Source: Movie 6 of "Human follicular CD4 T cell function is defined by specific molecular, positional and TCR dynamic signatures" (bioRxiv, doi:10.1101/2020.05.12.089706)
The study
The authors compare CD4 T cell subsets from human tonsils and lymph nodes, including their tissue position, phenotype and T-cell receptor (TCR) behaviour. Here, sorted tonsillar CD4 T cells are placed on a glass-supported lipid bilayer carrying dye-labelled anti-CD3 antibody (OKT3), ICAM-1 and CD80, at 37 °C, which stands in for an antigen-presenting cell.

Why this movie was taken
It is one of three live recordings (movies 4-6) of in vitro immunological synapse formation by PD-1lo, PD-1dim and PD-1hi (TFH) cells. From the listed order this should be the PD-1hi TFH cell, but the legend does not match movies to subsets explicitly. TIRF microscopy, 100x objective, shows the contact with the bilayer. Red, ICAM-1 (integrin ligand); green, TCR (presumably via the labelled anti-CD3). Panels appear to be, left to right: red, green, merge. The printed clock runs from 0:00:00.000 to 0:03:57.450 over 51 frames, about 4.7 s apart on average. The length of the white scale bar is not stated.

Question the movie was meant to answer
How are TCR and ICAM-1 arranged at the contact, and does this arrangement change over time?

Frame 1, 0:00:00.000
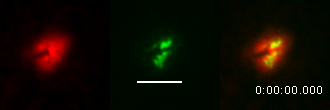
A human tonsillar CD4 T cell, probably a PD-1hi follicular helper cell, is treating a fluid lipid bilayer as if it were an antigen-presenting cell. Its TCR/CD3 complexes bind the mobile anti-CD3, its integrin LFA-1 binds ICAM-1, and CD28 can bind the unlabelled CD80. Both labels sit on the bilayer ligands, so each signal reports where the cell has captured and gathered ligand. In many T cells on such bilayers, TCR microclusters form at the spreading edge and retrograde actin flow, then dynein on microtubules, carries them inward to a central cluster (cSMAC) ringed by LFA-1–ICAM-1 (pSMAC). The experiment asks whether this cell builds that bullseye or keeps another arrangement.

The cell is already attached and engaged when recording starts, so clock zero is not first touch. LFA-1 has concentrated ICAM-1 across a compact contact, densest in its interior rather than in a ring, and a narrow cleft reaching in from one side holds little ICAM-1. The TCR is gathered into two main irregular groups of clusters, with fainter puncta beside them, and these largely lie within ICAM-1-rich areas. TCR and integrin are therefore not yet segregated. The cleft is probably membrane lifted off the bilayer, since it has little TCR signal either.

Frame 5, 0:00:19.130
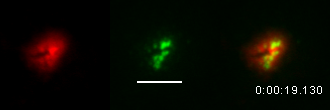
The cell keeps its TCR in separate patches instead of gathering it into one centre. Over 19 s the two main groups hold their places. The group on the far side of the gap from the compact upper patch loosens into more distinct puncta, and the smaller clusters beside the cleft persist. Receptors captured by anti-CD3 are therefore still being rearranged locally, perhaps by actin, but show no net inward transport yet. This is too short a time to rule out later cSMAC formation.

LFA-1 keeps its densest ICAM-1 focus at the inner end of the cleft. That focus sits largely in the gap between the TCR groups, so TCR and integrin share the contact but their peaks do not coincide. ICAM-1 drops by about a quarter across the whole contact and in the surrounding bilayer, within one interval of about 5 s and without a matching fall in TCR signal. Such a uniform drop is probably a focus or illumination change, so it is not evidence that the cell has loosened or redistributed its adhesion. The cleft itself persists, so it is probably a stable membrane fold or lifted region.

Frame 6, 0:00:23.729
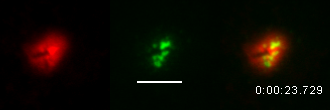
The cell holds the adhesion pattern it already had. ICAM-1 rises by about a quarter over 4.6 s across nearly the whole contact and in the nearby bilayer, but this only returns it to about its level of 10 s ago. The preceding fall was therefore a brief imaging dip, not loss and recovery of LFA-1 bonds or bleaching. LFA-1 still has its densest ICAM-1 as a wedge at the inner end of the cleft, with no clear gain over its earlier strength. The cleft persists with ICAM-1 along both flanks, which supports a local lifted fold.

The TCR still occupies two main groups on either side of the ICAM-1 focus. The outermost cluster of the lower group sits slightly closer to the middle, so that group looks more compact, while the upper patch stays put. Actin may be pulling that cluster inward, but one small step in one group is not yet cSMAC formation, and no integrin ring has appeared.

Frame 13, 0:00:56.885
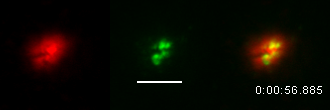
The cell coarsens its TCR clusters and draws them modestly together. In the group beyond the ICAM-1 focus, separate puncta coalesce, mostly by about 48 s, into a rounded cluster linked to a smaller inner one, while the upper patch resolves into two lobes. The TCR footprint contracts by about 10% in radius over these 33 s, and the gap between upper patch and inner cluster partly fills with TCR. Short-range actin flow, or diffusion and sticking, probably pushes anti-CD3-bound receptors together. The two groups remain distinguishable and no single centre appears.

LFA-1 keeps its densest ICAM-1 between these groups, with no peripheral ring. At about 33 to 38 s a small ICAM-1-poor hole opens under the lower TCR group, then partly refills by about 52 s. This is the first local sorting of TCR from integrin, and it is unstable. The shorter TCR–anti-CD3 bond may help exclude the taller LFA-1–ICAM-1 pair. The cleft becomes shallower and partly fills with ICAM-1, suggesting that lifted membrane is settling back onto the bilayer; the fold is less stable than it first seemed.

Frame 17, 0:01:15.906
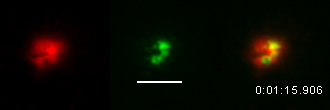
The cell sorts TCR from integrin around one cluster more lastingly, without organising the whole contact. At about 1:06 the ICAM-1-poor hole that appeared briefly near 0:38 deepens again into a small, rounded gap in the adhesive zone below the cleft, and it persists. The rounded lower TCR cluster sits over it. Because anti-CD3 signal remains there, lifted membrane alone is a poor explanation. The captured TCR complexes are probably holding the membranes too close for taller LFA-1–ICAM-1 pairs, perhaps helped by local actin. This resembles a miniature, off-centre synapse.

Elsewhere, the upper TCR lobes merge, and that patch links more closely through the inner cluster to the lower one, making a curved chain beside the ICAM-1 focus. The TCR footprint stops contracting, so the clusters are now joining where they stand. LFA-1 keeps its central focus, while the ICAM-1 contact shrinks by about a tenth, suggesting a more compact adhesion, though fading of its faint margin may add to this. The cleft remains distinct toward its mouth, so its earlier partial filling was not lasting closure.

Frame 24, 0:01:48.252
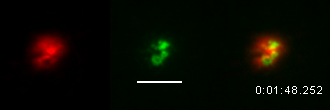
The cell remodels its TCR clusters in place, still without building a single centre. By about 1:25 the lower cluster resembles a small ring, and its dim middle, only modestly below the rim, is seen on and off to 1:48. The ICAM-1-poor hole lies largely within this ring. Packed TCR may not be the only thing excluding integrin: slight membrane lifting or receptor internalisation in the middle could contribute, and TIRF cannot separate them.

The TCR chain beside the ICAM-1 focus survives. From about 1:34 lobes and puncta stand out beside the upper patch and the neck to the inner cluster thins somewhat, but the neck still carries far more TCR, relative to the clusters it joins, than at the start. The inner cluster stays joined to the ring. Local actin forces are probably splitting and joining clusters, with no sustained inward transport.

LFA-1 keeps its focus between the TCR groups and gathers ICAM-1 into a sharper strip between cleft and hole, while ICAM-1 at the hole's outer border is weaker. Integrin surrounds TCR only partly and locally.

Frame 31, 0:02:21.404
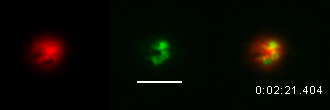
The cell turns its TCR clusters into an arc partly enclosing the central adhesion rather than collecting them at a centre. From about 1:57 the small lower ring opens on the side facing the ICAM-1 focus, becoming an irregular curved band by 2:21. The earlier ring was therefore temporary. The upper patch rounds up by about 2:02, and its link to the inner cluster tightens again, so the former two groups now form one connected chain. Local actin forces probably stretch and merge clusters, without sustained inward transport.

LFA-1 keeps its densest ICAM-1 within the TCR arc, the reverse of a bullseye in outline, although moderate TCR signal overlaps it. The ICAM-1-poor hole remains over the lower TCR band even though the ring has opened, so TCR-associated exclusion regains some support, although lifted membrane is still possible. Faint ICAM-1 extends around the outer side of the lower TCR clusters, giving a rounder contact with nearly unchanged area. The cell has therefore redistributed its adhesive margin rather than spread. This margin is much weaker than the central focus and is not yet a pSMAC. The cleft persists but becomes shallower and fills at its inner end.

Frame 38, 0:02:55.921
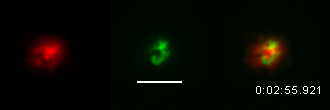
The cell sharpens its TCR arc without closing it into a centre. The lower band stays thick and irregular until about 2:40, then thins by 2:56 into a smooth hook open toward the ICAM-1 focus, while the spur beside the cleft fades. Captured receptors are probably being swept along a curved actin structure or the edge of a membrane fold, although loss of some receptors from the surface would also thin the band. The upper patch merges almost completely with the inner cluster between about 2:31 and 2:46, then its edge frays into lobes around an intact bright core. It stays in place, so there is still no sustained inward transport.

LFA-1 keeps its central focus, but the ICAM-1 strip between cleft and hole shortens into a knob pointing into the mouth of the hook. The ICAM-1-poor hole partly fills from about 2:26 to 2:46 and deepens again as the hook sharpens. This timing links the two, consistent with TCR-associated exclusion or with a shared membrane fold. ICAM-1 becomes patchier on the cleft side and the contact outline more irregular, so the earlier rounder margin was temporary and did not mature into a pSMAC.

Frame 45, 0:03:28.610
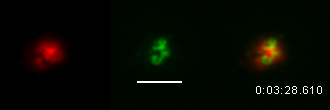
The cell keeps the interlocked arrangement it reached at 2:56, adjusting its parts without converting it into a bullseye. The TCR arc still curves around the central adhesion, but from about 3:09 the lower hook loses its smooth outline, and by 3:29 it is a shorter, lumpier band with a narrower mouth. The upper patch stays in place and draws out into a slimmer, lobed cluster. Captured receptors are probably still being pulled locally by actin. TCR signal falls by about 6%, continuing a gradual fade present since the start. Bleaching could explain this, and internalisation or slight lifting could add to it, but there is no transport to a centre.

LFA-1 holds its densest ICAM-1 in the same place between the TCR groups, while the surrounding contact shrinks by about a tenth and becomes lopsided from about 3:05: ICAM-1 persists as a lobe below the cleft and thins above it. The cleft now nearly meets the ICAM-1-poor hole, so the low-ICAM-1 zone probably combines lifted membrane on the cleft side with TCR-associated exclusion under the hook. The weak outer margin still forms no pSMAC.

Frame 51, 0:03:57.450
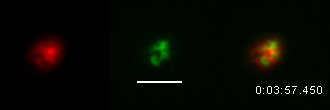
The cell ends the recording with TCR and integrin still in interlocking patches, so nearly four minutes of engagement produce neither a cSMAC nor a complete integrin ring. The upper TCR patch broadens and stays joined to the inner cluster, while the lower band shortens into a compact hook by about 3:38 and stays where it was. The link between hook and inner cluster looks weaker in the last frame, too late to know whether it breaks. Local actin forces probably keep reshaping these clusters, without sustained inward transport.

LFA-1 keeps its ICAM-1 focus between the TCR groups. From about 3:38 the contact becomes rounder again, so the lopsidedness seen at 3:29 was temporary. ICAM-1 now borders the outer side of the lower TCR cluster more continuously, which supports TCR-associated exclusion there, though lifted membrane remains possible. ICAM-1 on the cleft side forms uneven streaks, probably adhesion along a ruffled membrane. A later bullseye cannot be excluded.

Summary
A human tonsillar CD4 T cell, probably PD-1hi TFH, engages a bilayer standing in for an antigen-presenting cell. Its TCR/CD3 gathers mobile anti-CD3 and its LFA-1 gathers ICAM-1, so both signals report captured ligand. At 0:00 the cell is already attached, with two main TCR groups inside an ICAM-1-rich contact indented by a narrow cleft. In the first minute TCR clusters coalesce and the TCR footprint contracts by about 10% in radius, then stops. By about 1:16 the groups are joined into one chain, which loosens and tightens but persists. An ICAM-1-poor hole appears under the lower cluster at about 0:38, partly refills, and reopens at about 1:06. That cluster becomes a shallow ring by about 1:25, opens from about 1:57, forms a smooth hook by 2:56 and shortens by 3:57. Local actin forces probably drive this remodelling. The ICAM-1 focus persists while the contact shrinks by about a fifth. Both signals fade, ICAM-1 more than TCR, and bleaching probably contributes, so the fading alone does not show ligand release.

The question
In this cell, TCR forms two groups that become a connected arc around an off-centre ICAM-1 focus. The arrangement changes locally, from two groups (0:00, 0:24) to chain (1:16), ring plus patch (1:48), hook (2:56) and compact hook (3:57), but neither a cSMAC nor a complete pSMAC ring appears. TCR and integrin interlock, with partial overlap, especially at the upper patch. Of the two companion recordings, movie 4 (PD-1lo if the listed order holds) shows TCR drawn into one central cluster within an ICAM-1 hole over the same time, while movie 5 keeps many scattered clusters. The bilayer assay can therefore reveal centralisation, and this cell does not show it. The answer is clear for this cell and interval, but only partial for synapse formation: first contact is missing, cSMAC formation on bilayers can take about 10 min (PMC4923147), and single cells of unconfirmed subset cannot show what distinguishes TFH cells.

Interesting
1. LFA-1 keeps its densest ICAM-1 between the TCR groups, the reverse of a bullseye in outline. A stable actin-anchored adhesion could hold TCR clusters apart; in other T cells, immobilised ICAM-1 stops centripetal actin flow and TCR centralisation (PMC12993941). The position is clear; the mechanism is a guess. Image F-actin and active LFA-1, test ICAM-1 mobility at the focus by photobleaching recovery, then perturb actin or block LFA-1.

2. The lower TCR cluster overlies low ICAM-1, whereas the upper patch overlaps ICAM-1 more, and the hole fills and reopens as the lower cluster changes shape. Close TCR contacts may exclude integrin only at some clusters, or membrane height may differ. I am moderately confident in the difference, less in its cause. Measure membrane height by interference reflection or variable-angle TIRF, and compare phospho-ZAP-70 between clusters.

3. The lower cluster passes from clump to ring to hook. Actin could be reshaping it, or receptors could be leaving its middle by internalisation or lifting. The hook is clear, the ring is shallow, and receptor loss is uncertain. Combine actin imaging with a membrane dye and an endocytosis assay, including dynamin inhibition.

